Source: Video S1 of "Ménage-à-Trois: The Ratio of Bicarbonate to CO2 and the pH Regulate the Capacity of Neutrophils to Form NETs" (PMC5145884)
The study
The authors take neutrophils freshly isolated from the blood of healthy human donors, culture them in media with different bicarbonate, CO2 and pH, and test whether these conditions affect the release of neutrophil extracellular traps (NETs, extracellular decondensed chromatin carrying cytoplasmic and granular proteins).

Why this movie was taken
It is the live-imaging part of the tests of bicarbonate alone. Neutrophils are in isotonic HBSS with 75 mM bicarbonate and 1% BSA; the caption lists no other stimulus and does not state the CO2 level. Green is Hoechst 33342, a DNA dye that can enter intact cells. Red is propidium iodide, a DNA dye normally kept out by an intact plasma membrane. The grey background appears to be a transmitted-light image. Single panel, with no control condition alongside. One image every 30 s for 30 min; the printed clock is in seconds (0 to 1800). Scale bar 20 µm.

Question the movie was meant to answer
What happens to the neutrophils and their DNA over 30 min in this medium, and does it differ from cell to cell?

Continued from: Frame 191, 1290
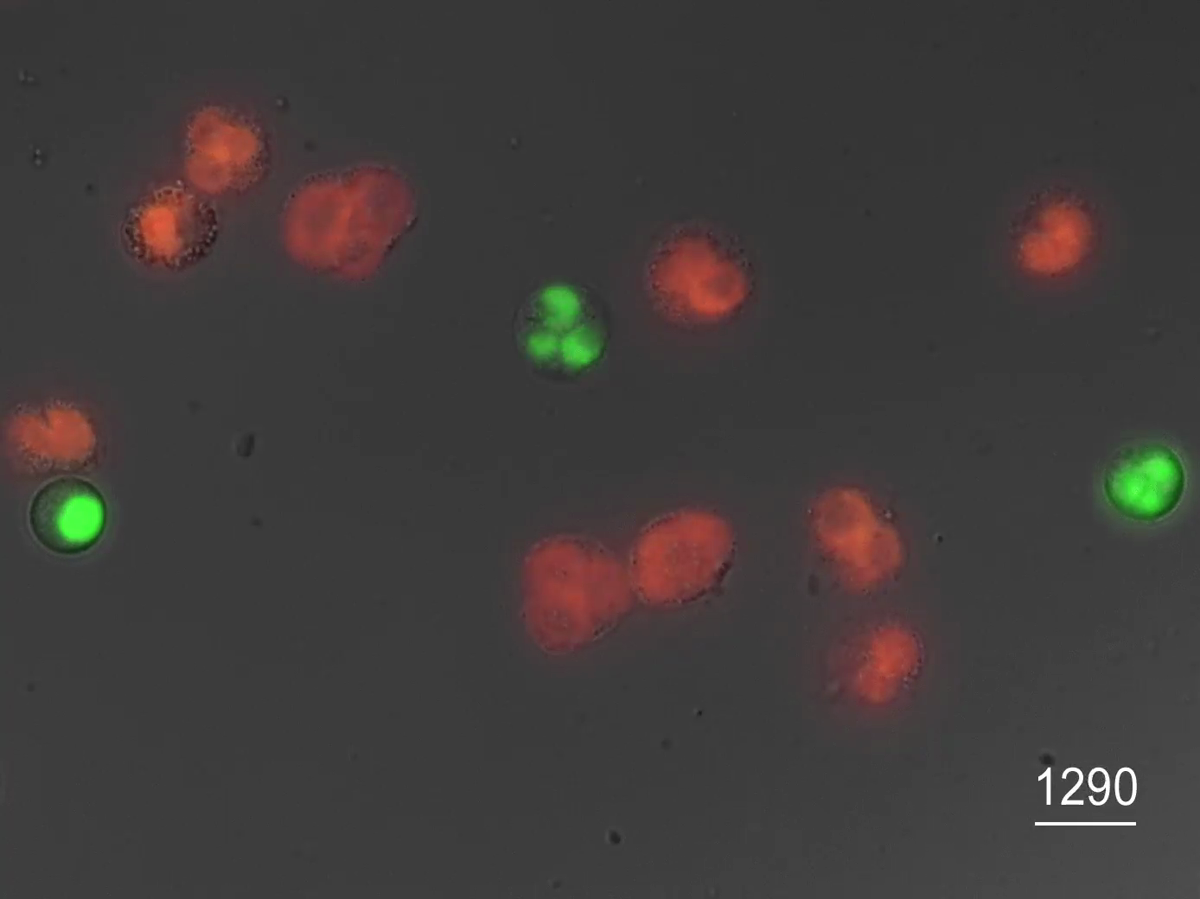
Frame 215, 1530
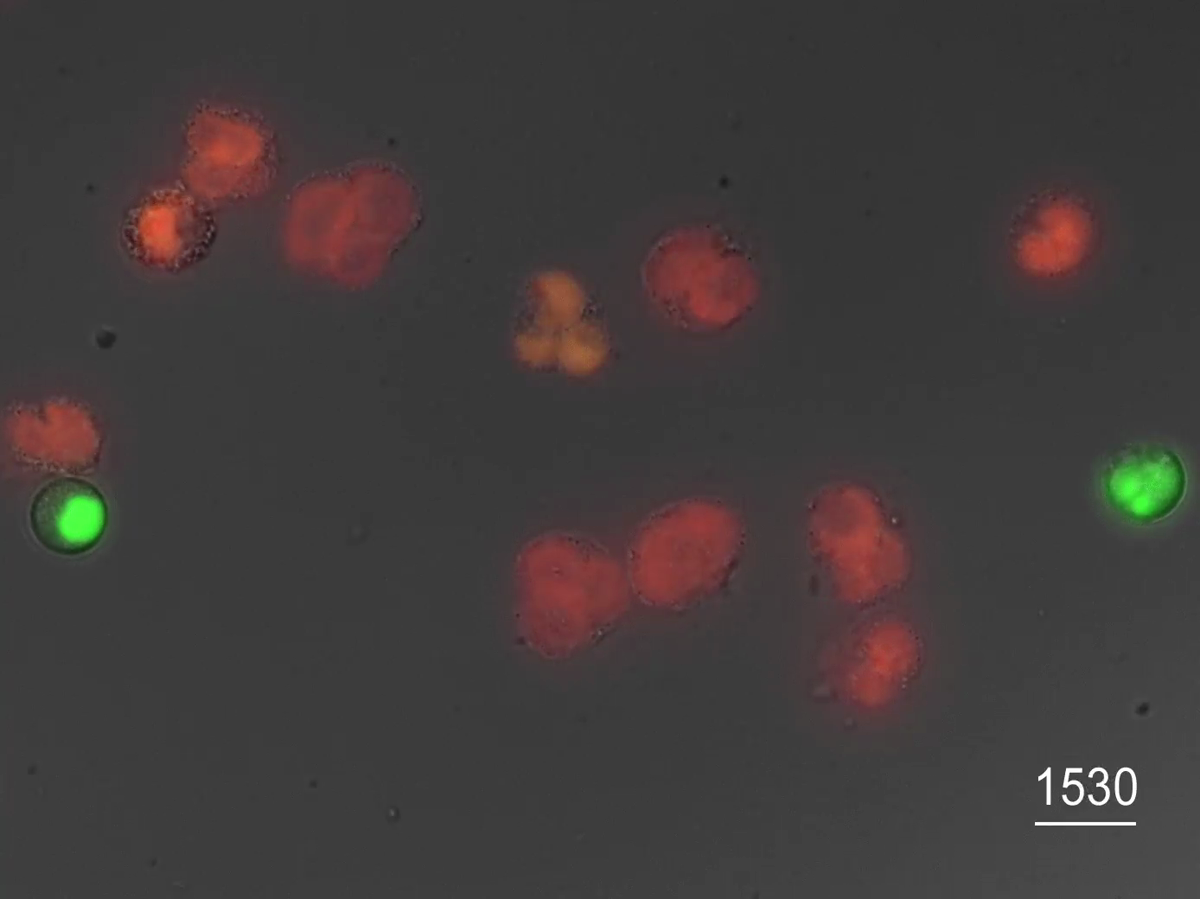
The central three-lobed neutrophil completes its lysis, leaving eleven of thirteen permeable and two intact. It swells from about 16 to 21 µm across and pales as Hoechst fades. Propidium iodide is faint at 1320 s and clear by 1350 s, while the swollen outline is still visible; the outline fades afterwards. The membrane therefore becomes leaky before the cell body falls apart, which fits volume failure followed by rupture. Propidium iodide keeps building to 1530 s while residual Hoechst declines. The three lobes stay separate, yet their total area grows by about 60%, so chromatin starts to loosen around lysis without the lobes merging.

Chromatin loosens further in cells permeable for longer. In the upper central cell, DNA spreads from a lobed body to fill most of the cell ghost by 1530 s, and its propidium iodide signal becomes paler, as if similar DNA occupied more area. That goes beyond the nucleus-sized body I described earlier. The granular cell's partner and the right-hand cell also broaden, while the granular and upper-right nuclei stay compact, so time since lysis isn't the only factor. Granule proteases or histone modification could contribute, as could passive swelling. DNA still remains within or close to each ghost, without evident NET strands.

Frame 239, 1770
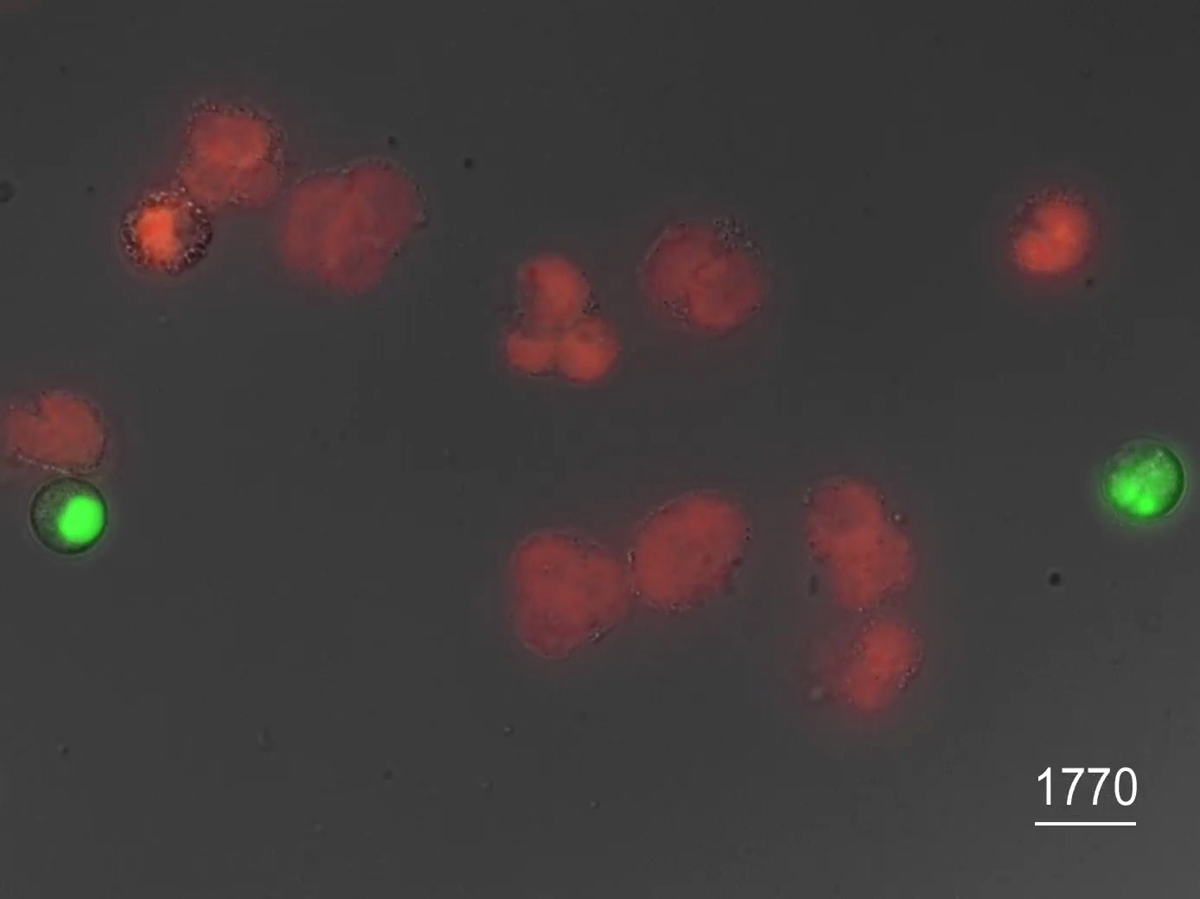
No further neutrophil breaks down, so eleven of thirteen remain permeable and two intact, and the change is now in chromatin exposed by lysis. In the central three-lobed cell, residual Hoechst gives way steadily to propidium iodide until little remains by 1770 s, about seven minutes after dye entry. Its lobes stay separate but enlarge and spread apart, their combined area growing by about half in this interval, so this most recently lysed nucleus is loosening faster than the older ones. The right-hand nucleus also grows, by nearly a third.

Nuclei that were already broad, in the upper-left three-lobed cell, upper central cell and central pair, expand only by about 10-20% and become paler. Their summed dye signal falls by only about 5%, so the paling mainly reflects similar DNA spread over more area, with little bleaching or DNA loss needed. The granular and upper-right nuclei stay compact and bright. Slow enzymatic or passive swelling remains possible.

The two survivors keep round outlines and Hoechst-stained nuclei, one single-mass and one lobed, so nuclear shape doesn't predict resistance. Neither nucleus expands, so the swelling belongs to the lysed cells and is not a staining drift. The movie thus shows asynchronous lysis followed by unequal chromatin loosening; DNA stays at each ghost, without visible NET strands, and bicarbonate's role cannot be isolated without a control.

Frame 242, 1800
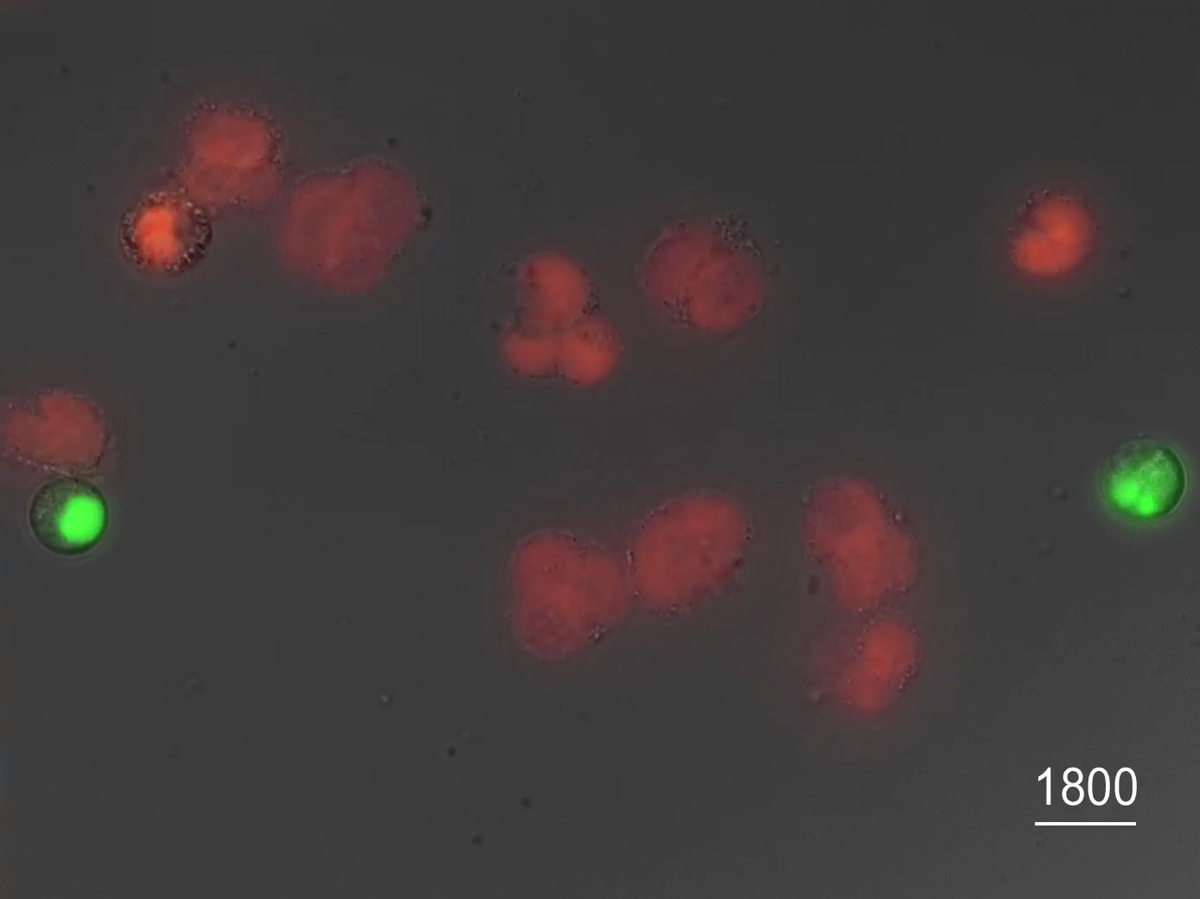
The neutrophils do not visibly change over these last 30 s: eleven of thirteen remain permeable to propidium iodide, and the two survivors still exclude it and keep their Hoechst-stained nuclei. The lysed cells' DNA also holds its shape, with three distinct lobes in the central cell, broad pale nuclei in the central pair and compact ones in the granular and upper-right cells. Chromatin loosening is therefore slow and uneven compared with the roughly minute-long collapse that preceded lysis, probably because it depends on gradual enzymatic or passive swelling.

At 30 min, DNA is exposed but still sits at each ghost, without visible strands. That fits lysis with partial decondensation, and could be an early NET stage or necrosis. Markers such as elastase or citrullinated histone on the DNA would help distinguish them. The survivors may simply have a longer delay, since the movie ends before their fate is known.

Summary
Neutrophils keep segmented chromatin inside a nuclear envelope and plasma membrane, and here containment appears to fail in stages. At 0 s all thirteen cells are round and exclude propidium iodide; by 90 s four push out protrusions, and some of these then bleb. From about 210 s, cells break down one by one. Most swell, pale and lose Hoechst signal, then admit propidium iodide, as expected if volume control fails before the membrane gives way. Entry runs from 240 s in the lowest cell to about 1320-1350 s in the central three-lobed cell, leaving eleven permeable and two intact.

Exposed chromatin then loosens over minutes, probably by enzymatic action, passive swelling or both. By 1800 s, DNA in the upper-left three-lobed cell and central pair spans about 25-28 µm, against intact cell diameters of about 15-17 µm and swollen ghosts of about 21 µm, while survivors' nuclei do not expand this way. My early notes, which called this DNA cell-sized, did not anticipate the spread. It still forms compact-edged clouds at each ghost, without visible strands.

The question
The movie answers this partly. It shows clearly that most neutrophils lyse within 30 min and that they differ in timing, nuclear loosening and survival. Frames at 0, 330, 1050 and 1530 s show cells clearly excluding propidium iodide falling from thirteen to eleven, three and two; the 1800 s frame shows broad DNA clouds beside compact nuclei and intact cells. The order differs from NETosis driven by PMA, where chromatin fills the cell before the membrane ruptures after about two hours (PMC6138659); here the membrane leaks while most nuclei are still compact, and most of the expansion follows. This fits early or non-stranded NETs but also necrosis with chromatin swelling. Neither granule proteins nor histone marks are labelled. The medium is at ambient CO2, so bicarbonate cannot be separated from alkaline pH. A companion movie of the same medium with DIDS, an anion-transport inhibitor, shows the first dye entry at about 1000 s, with eight of nine cells permeable by 1800 s. Since it uses the same dyes and imaging schedule, dye, light or glass contact alone are less likely to set the timing, though each condition is one field.

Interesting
First, chromatin loosening does not follow time since lysis. The granular and upper-right nuclei, which lysed early, stay compact, whereas the lowest cell's DNA roughly doubles in area and the left pair's upper cell's triples. All four protruded, so protrusion does not predict the outcome. Differences in granule enzymes could, with low confidence; tracking many cells with an elastase activity probe or inhibitor would test it.

Second, Hoechst falls before propidium iodide is detectable in most lysing cells, clearest in the upper central and central three-lobed cells, while the two survivors keep their signal, so bleaching is unlikely. I am fairly sure of the order, but not whether chromatin changes or small-molecule leakage comes first. A histone tag, a cytosolic dye and size-graded permeability probes could separate these.

Third, delays vary by about eighteen minutes while collapse takes one to two minutes, and the left pair's intact cell outlasts its lysed neighbour. This suggests a cell-intrinsic threshold, with moderate confidence. After ionomycin, too, entry into NETosis is highly variable but the later steps keep consistent timing (PMC7502743), and neutrophil internal pH follows external pH within 10-20 min (PMC5816902), a range that overlaps the delays here. The DIDS delay is consistent with anion transport helping set the threshold; single-cell pH and calcium imaging at fixed external pH would test it.

